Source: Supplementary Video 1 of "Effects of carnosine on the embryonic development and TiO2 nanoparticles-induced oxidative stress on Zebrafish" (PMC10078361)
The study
The authors keep zebrafish embryos in multi-well plates from the blastula stage, one embryo per well at about 26 °C, expose them to the dipeptide carnosine (0.1 to 20 mM) or to titanium dioxide nanoparticles, and follow development, survival, heartbeat, body length and oxidative stress up to 96 hours post fertilization (hpf).

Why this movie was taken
It is the untreated control at 48 hpf, for comparison with carnosine-exposed embryos filmed at the same age. A single embryo is seen through a binocular microscope with a camera, apparently in plain transmitted light; no fluorescent marker is described for these recordings. One panel, no scale bar and no clock; frame interval and total duration are not stated, and many frames are duplicates. The "clideo.com" text is a video-editing watermark.

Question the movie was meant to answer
What do the form, heartbeat and any movement of an untreated embryo look like at 48 hpf, as a baseline for judging treated embryos?

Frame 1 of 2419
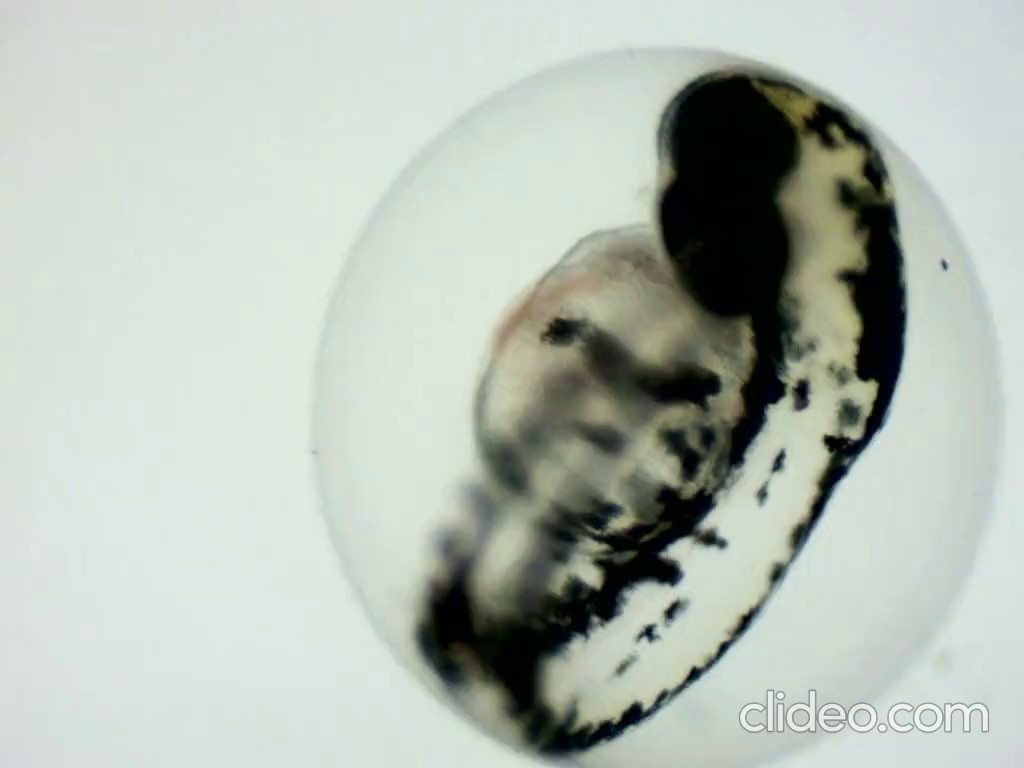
This is a zebrafish embryo still inside its chorion, late enough that organ building is giving way to organ function. The trunk and tail are too long for the capsule, so the body curls around the yolk, which feeds the embryo until it can eat. Retinal pigment epithelium has made the eyes opaque. Neural crest-derived melanophores have filled with melanin along the back, the flank midline and the belly, and have spread over the yolk; the tint over the head probably comes from xanthophores. The trunk between the stripes stays clear, consistent with healthy muscle.

At this age the heart normally lies between head and yolk, pumping blood that returns across the yolk surface in the common cardinal veins. A haemoglobin-tinted band along the yolk margin fits such a venous route, so red cells are probably collecting or passing there. One frame cannot show beating or flow.

Being unhatched at 48 hpf is normal, especially at 26 °C, where development runs slower than at the standard 28.5 °C. I see no obvious oedema or malformation, though the folded tail is partly hidden. The movie can now test whether the heart beats, blood moves and trunk muscle twitches, giving the untreated baseline for carnosine-exposed embryos.

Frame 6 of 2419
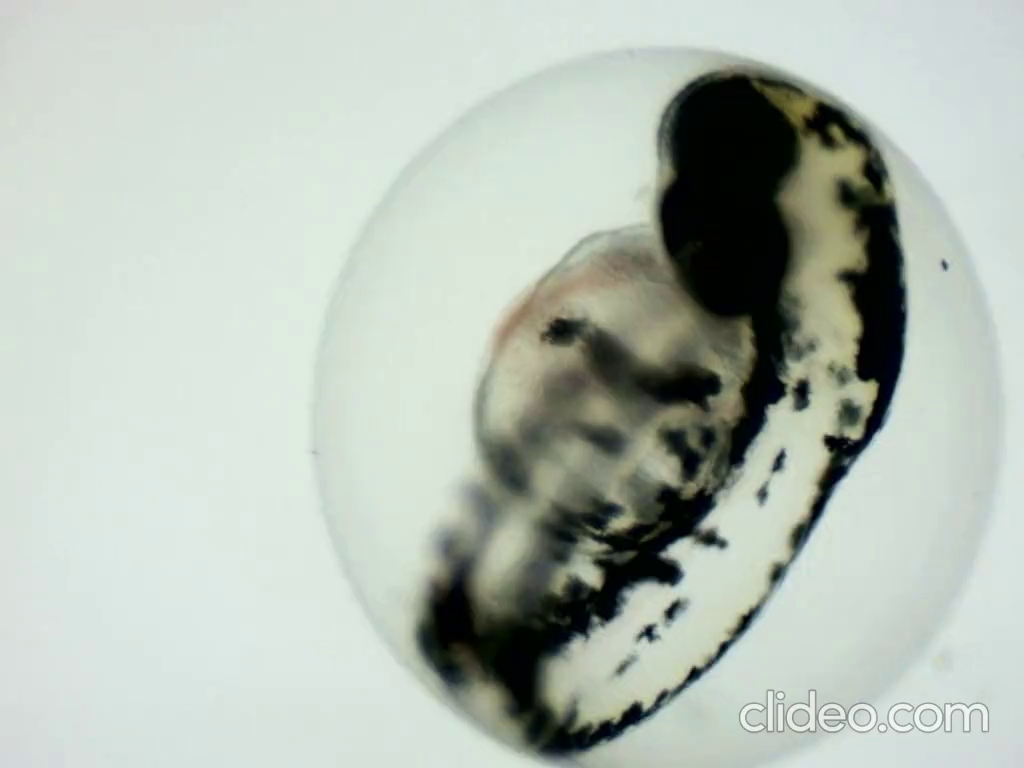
Blood is probably shifting within the venous inflow on the yolk, as expected if the heart is beating. The haemoglobin-tinted band along the yolk margin becomes stronger and more continuous, reaching toward the space beneath the head where the heart lies, while the tissue there loses some of its reddish-brown tint and changes texture. The eyes, trunk melanophores and yolk outline hold their positions, so a body twitch did not cause this.

A likely explanation is that red cells collect in the common cardinal vein and the atrial inflow while one chamber empties and another fills. I can't separate atrium from ventricle here, so the phase of the beat stays open, and compression may exaggerate such a faint tint change. One change gives neither rhythm nor rate; the tint would have to rise and fall repeatedly to show a heartbeat. The trunk muscle is quiet, which is normal between spontaneous movements at this age.

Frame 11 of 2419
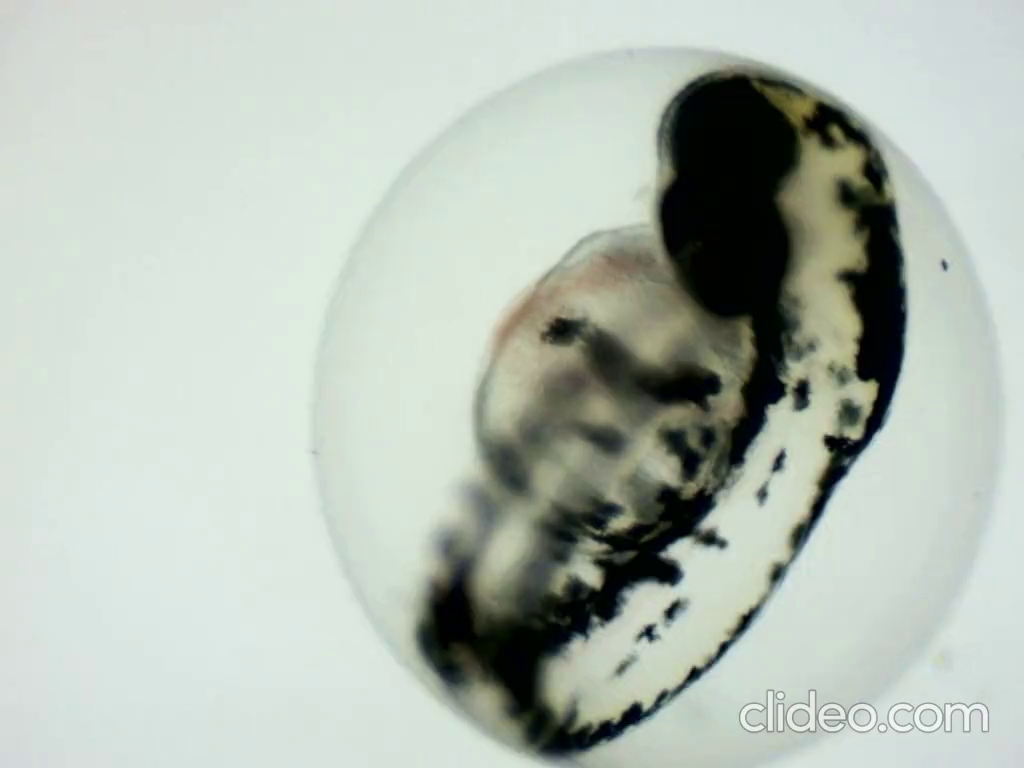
Blood at the venous end of the heart has probably advanced another step in the same beat. The leading end of the haemoglobin-tinted band now gathers into a denser reddish-brown patch on the yolk side of the heart region, while the stretch of band just behind it becomes a little paler. The tissue closest to the head, which lost its tint before, stays pale. A chamber topping up with red cells just as its inflow begins to empty would look like this, so the two changes together fit part of a heartbeat cycle. In zebrafish of this age, the atrium fills from the common cardinal veins and then empties into the ventricle, so the patch is a candidate for the filled atrium and the pale tissue beyond it for a ventricle not yet refilled.

The evidence is still weak, because the change is small, close to what compression could produce, and no chamber wall can be followed. It gives no rate.

The eyes, yolk margin and trunk melanophores hold their places, so neither skeletal muscle contraction nor rolling of the embryo explains the tint. The trunk remains at rest.

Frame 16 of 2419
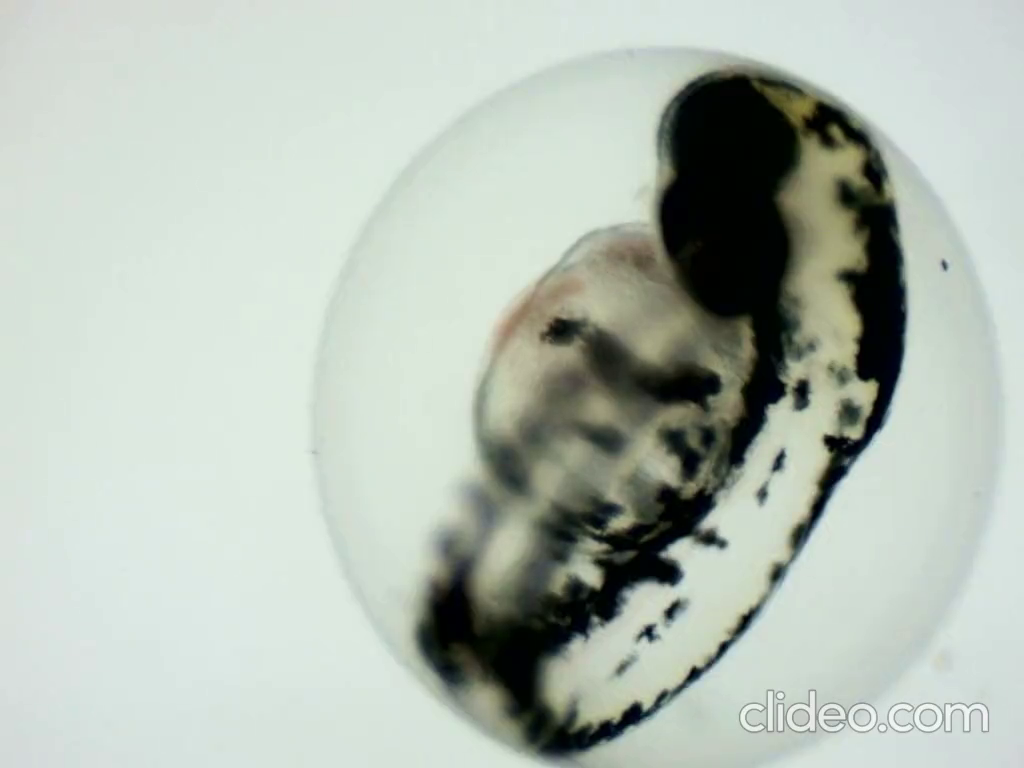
The heart is most likely moving a bolus of blood from its venous inflow into a chamber beneath the head. The haemoglobin-tinted band, nearly continuous before, has now split: red cells remain along the yolk margin and a denser, more compact pool lies under the head, with a pale gap between them. This continues the change in the last note and is clearer, so I now trust a real shift of blood more than compression.

Probably the segment in the gap has contracted and squeezed its red cells forward while venous blood waits behind it. If that segment is the atrium, the compact pool is the filling ventricle; if it is the inflow tract, the pool is the atrium. No chamber wall settles this.

The eyes, yolk melanophores and trunk stay put, so the heart works while skeletal muscle rests. A full cycle, and hence a rate, still requires the gap to refill and empty again.

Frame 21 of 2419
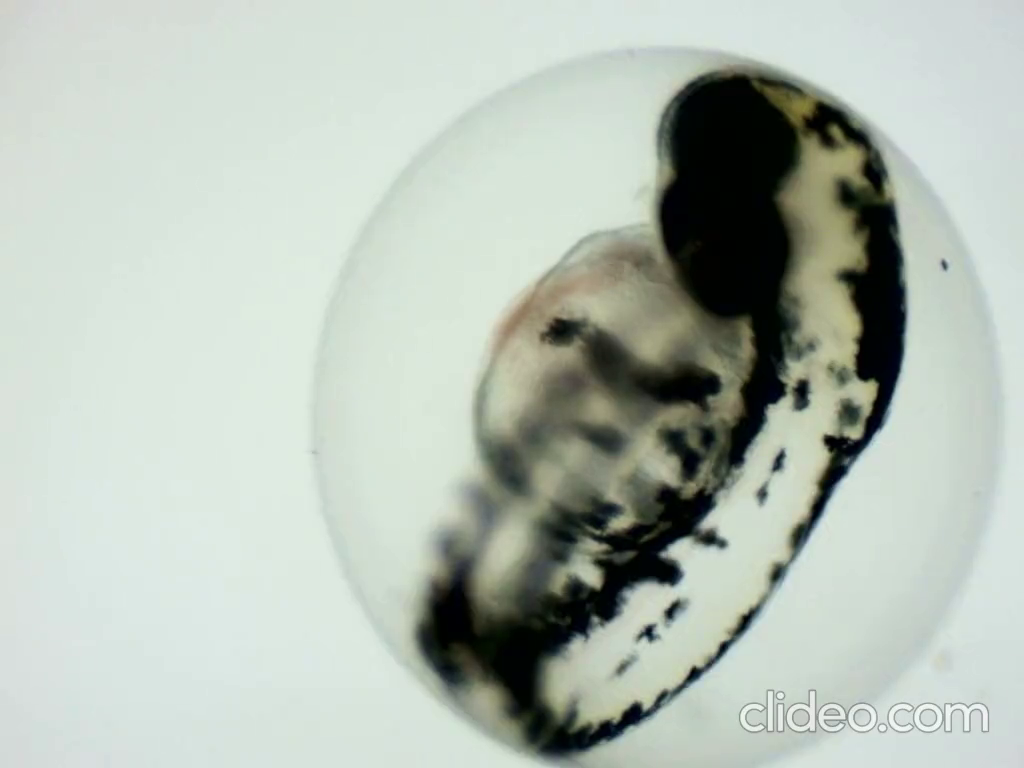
The heart has probably moved into the opposite phase of its beat: the segment that had squeezed out its blood has relaxed and refilled. Red cells again bridge the pale gap, so the haemoglobin-tinted band runs almost unbroken from the yolk margin to the tissue beneath the head, while the compact pool there thins and loses tint. One segment fills as its neighbour empties, as expected of an atrium in diastole beside a ventricle in systole. This favours the gap being the atrium and the pool the ventricle, though an inflow tract feeding the atrium remains possible without visible walls or valve.

The band has now gone from continuous to split and back, the return I was waiting for, so a repeating heartbeat is more convincing than a single shift of blood. One apparent cycle can't show regularity, and without a known frame interval it gives no rate. The trunk muscle stays at rest, so body movement is not driving the blood.

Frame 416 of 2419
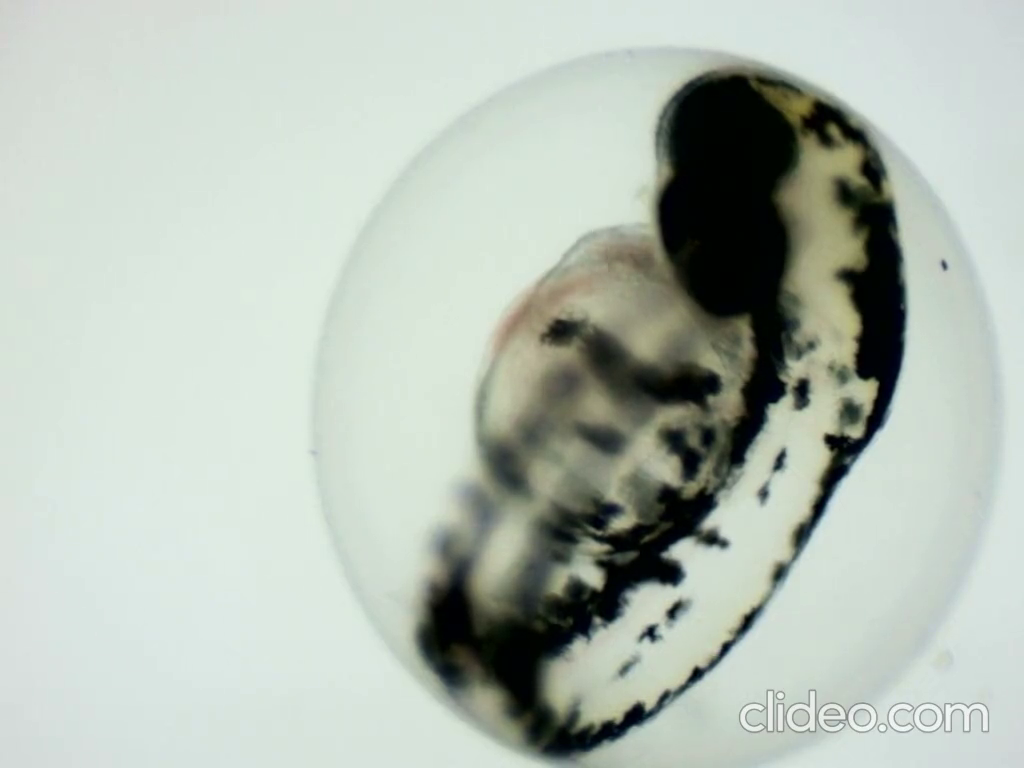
The heart is still beating some 22 cycles later, most likely with the same alternating filling and emptying. Red cells again form a pool beneath the head, separated by a paler stretch from those on the yolk margin, and the band is already growing back toward it. This split state alternates with a nearly continuous haemoglobin-tinted band, and one cycle takes about 19 frames on average. That recurrence answers my earlier doubt: it points to sustained pumping, probably driven by pacemaker cells at the venous end of the heart, as known in zebrafish. Alternation between neighbouring segments fits atrium and ventricle contracting in sequence, though the walls remain unresolved.

The venous band has neither swollen nor faded overall, so inflow and output appear roughly balanced, with no obvious blood pooling or pericardial swelling. The trunk keeps its curl, but its melanophores have crept slightly away from the yolk, by about 0.3% of the chorion's diameter, while the chorion stayed put. So gradual a shift suggests slow settling or rolling of the embryo rather than a twitch. Without a frame interval, there is still no rate in beats per minute.

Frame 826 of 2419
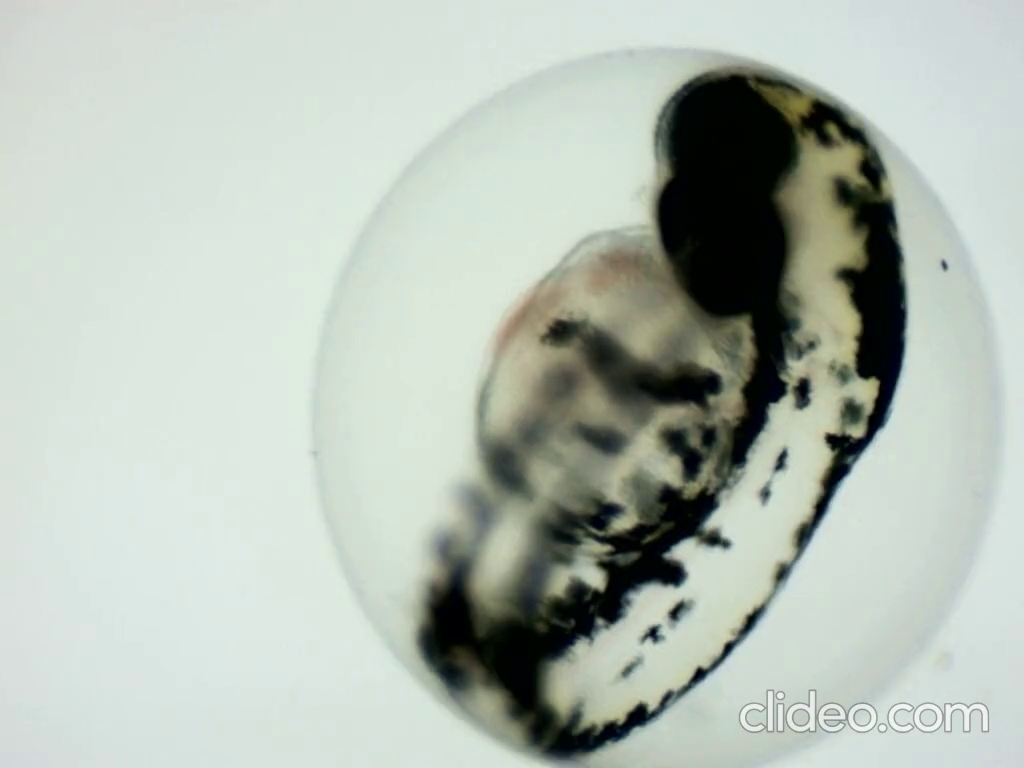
The heart keeps pumping at the same pace, with one cycle still taking 19 frames, so any slowing over this stretch is too small to detect. Within a beat, red cells form a compact pool on the yolk side of the heart region, then a pool closer to the head. Tint there then thins while the venous band lengthens, and the yolk-side pool returns, as now. This order fits blood passing from atrium to ventricle and then out while the atrium refills: the yolk-side pool probably marks the filled atrium and the headward pool the filled ventricle, though the walls remain unresolved.

Blood has not accumulated in the inflow and the yolk shows no obvious swelling. The melanophores keep their spread shapes, so pigment is not dispersing or contracting visibly, but those on the trunk go on creeping away from the yolk while the outer yolk margin edges the opposite way. Parts moving in different directions inside a still chorion fit a slow roll, or a slight loosening of the curl, better than the whole embryo sliding. The advance is smooth, so a twitch did not cause it; a brief twitch that returned to the same posture could still have been missed.

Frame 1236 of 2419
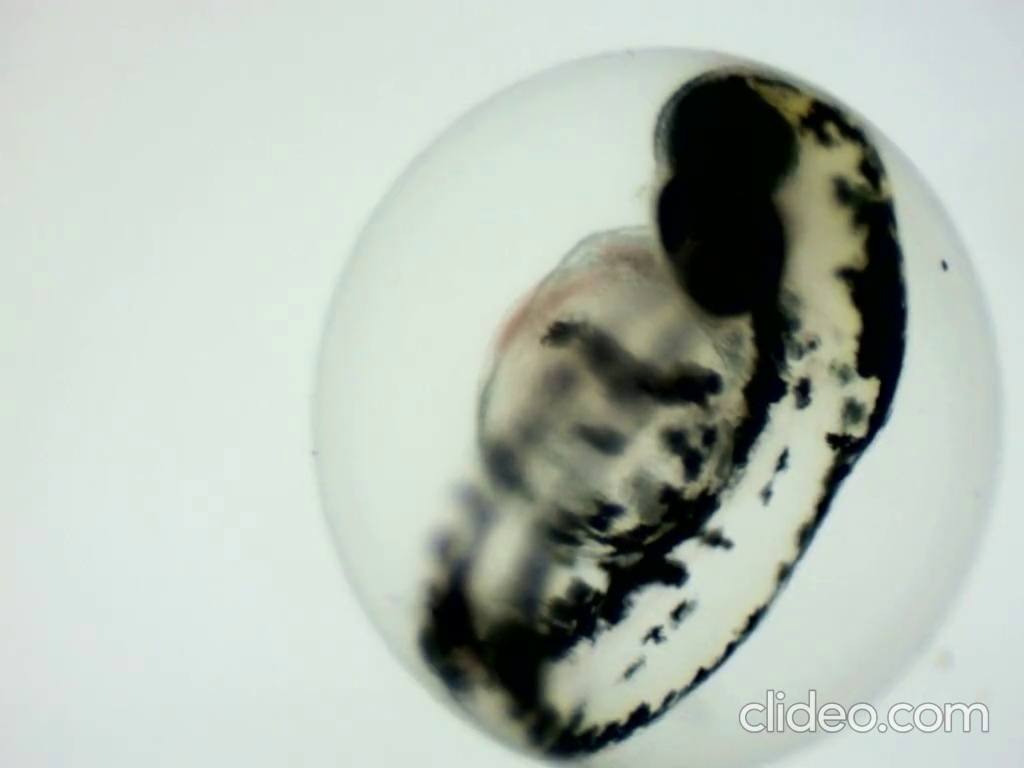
The heart is still pumping, and pacemaking, filling and ejection hold nearly steady: a cycle now averages 19.2 frames instead of 19.0, a lengthening of about 1%. Red cells again extend in a long band from the yolk margin toward the heart. Within the latest beat they gathered into a compact pool nearer the head, then that pool thinned as the band lengthened again. This fits the ventricle emptying while the atrium refills. Duplicated frames hide small beat-to-beat irregularities and could distort so slight a lengthening, and no absolute rate follows.

The difference from the previous frame is therefore one of beat phase, not a lasting shift of blood. The venous band has not filled further, as it might if a weakening heart let blood back up, and no oedema is evident. The trunk keeps its curl and the melanophores their shapes, while the slow drift of trunk pigment away from the yolk continues at about the earlier pace. Together these support a steady control baseline, with the heart as the only muscle clearly active.

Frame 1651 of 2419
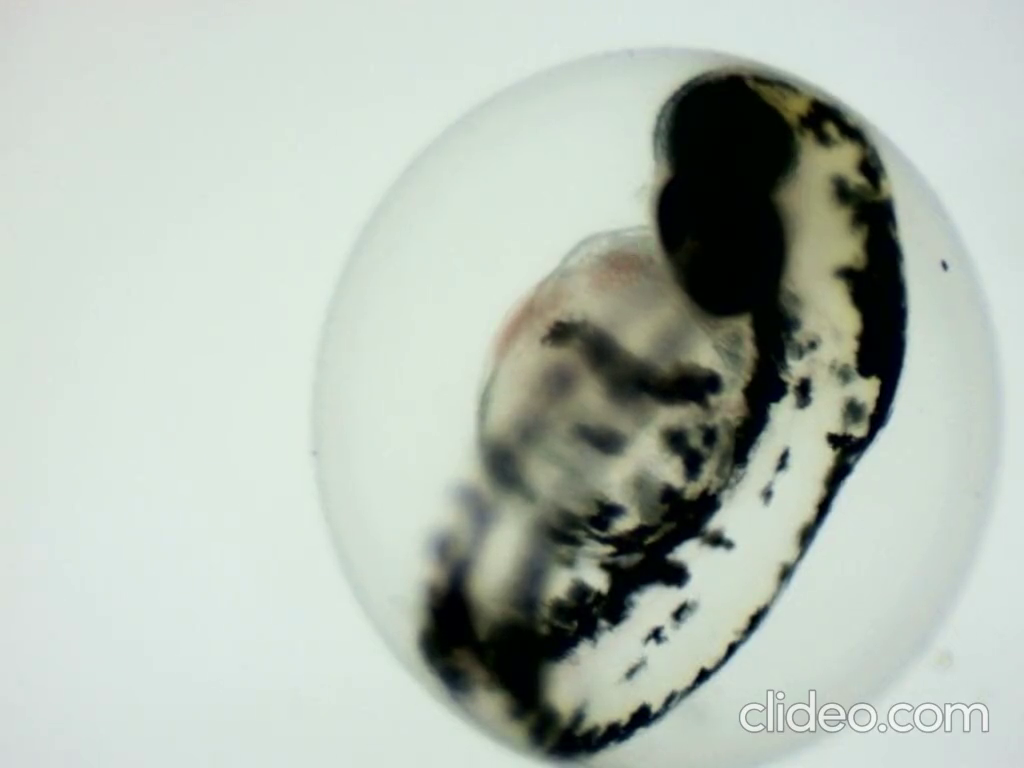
The heart has held its rhythm through some 22 more beats, and its condition looks unchanged, with a cycle still averaging 19.2 frames. Red cells are now gathered in a compact pool on the yolk side of the heart region, beyond a paler stretch from the venous band, whereas the previous frame caught the longer, more continuous band. That is a difference of beat phase.

In the beat just before, a similar yolk-side pool gave way to one closer to the head, which thinned while the band lengthened. The band rebuilds more gradually than the compact pool forms from it, which fits slower venous filling followed by quick atrial contraction. I see no pool returning toward the yolk, so net flow runs from vein to head. Some backflow is not excluded: in other work at 48 hpf, before valves form, blood normally runs back from ventricle to atrium for over 30% of the cycle [PMC2773122], and the atrioventricular canal is not resolved here.

Blood has not built up in the inflow and no oedema is evident. The trunk keeps its curl and its pigment still drifts, more slowly than before. An out-of-focus melanophore patch on the yolk now overlaps its neighbour; pigment at different depths sliding past itself supports a roll.

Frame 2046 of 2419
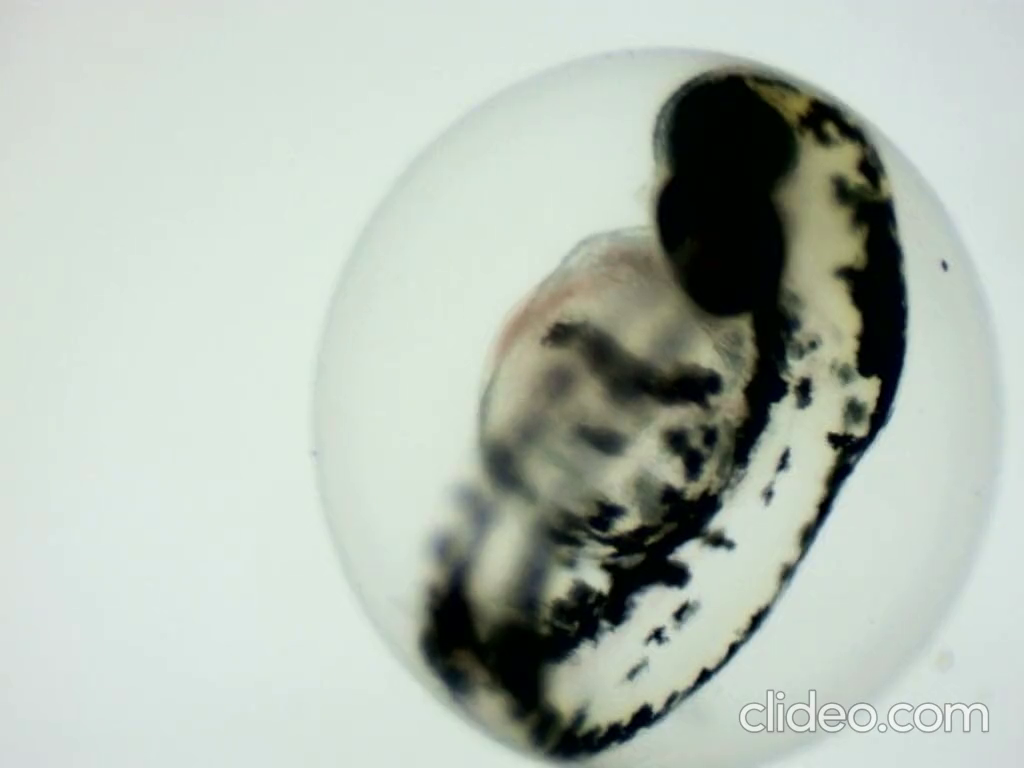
The heart is still pumping steadily, and its working state has hardly changed: a cycle averages 19.4 frames, about 1% longer again. Red cells now form a longer band from the yolk margin with only a thin pool near the head, where the previous frame showed a compact pool beyond a pale gap; that is a difference of beat phase.

This beat again has slow and fast parts. The band had lengthened gradually toward the heart, then broke within a few frames as the pool appeared closer to the head, and it is now rebuilding. This supports slow venous filling followed by quick atrial emptying into the ventricle, though the walls remain unresolved and duplicated frames limit the timing.

The inflow shows no blood backing up, and no oedema has developed. The trunk keeps its curl apart from the continuing slow drift of its pigment. In other zebrafish work, spontaneous coiling first peaks between about 19 and 27 hpf, and untreated controls showed a second peak of movement bursts near 38 hpf [PMC10293418]. A quiet trunk over one short recording at 48 hpf therefore need not mean weak muscle or poor motor control.

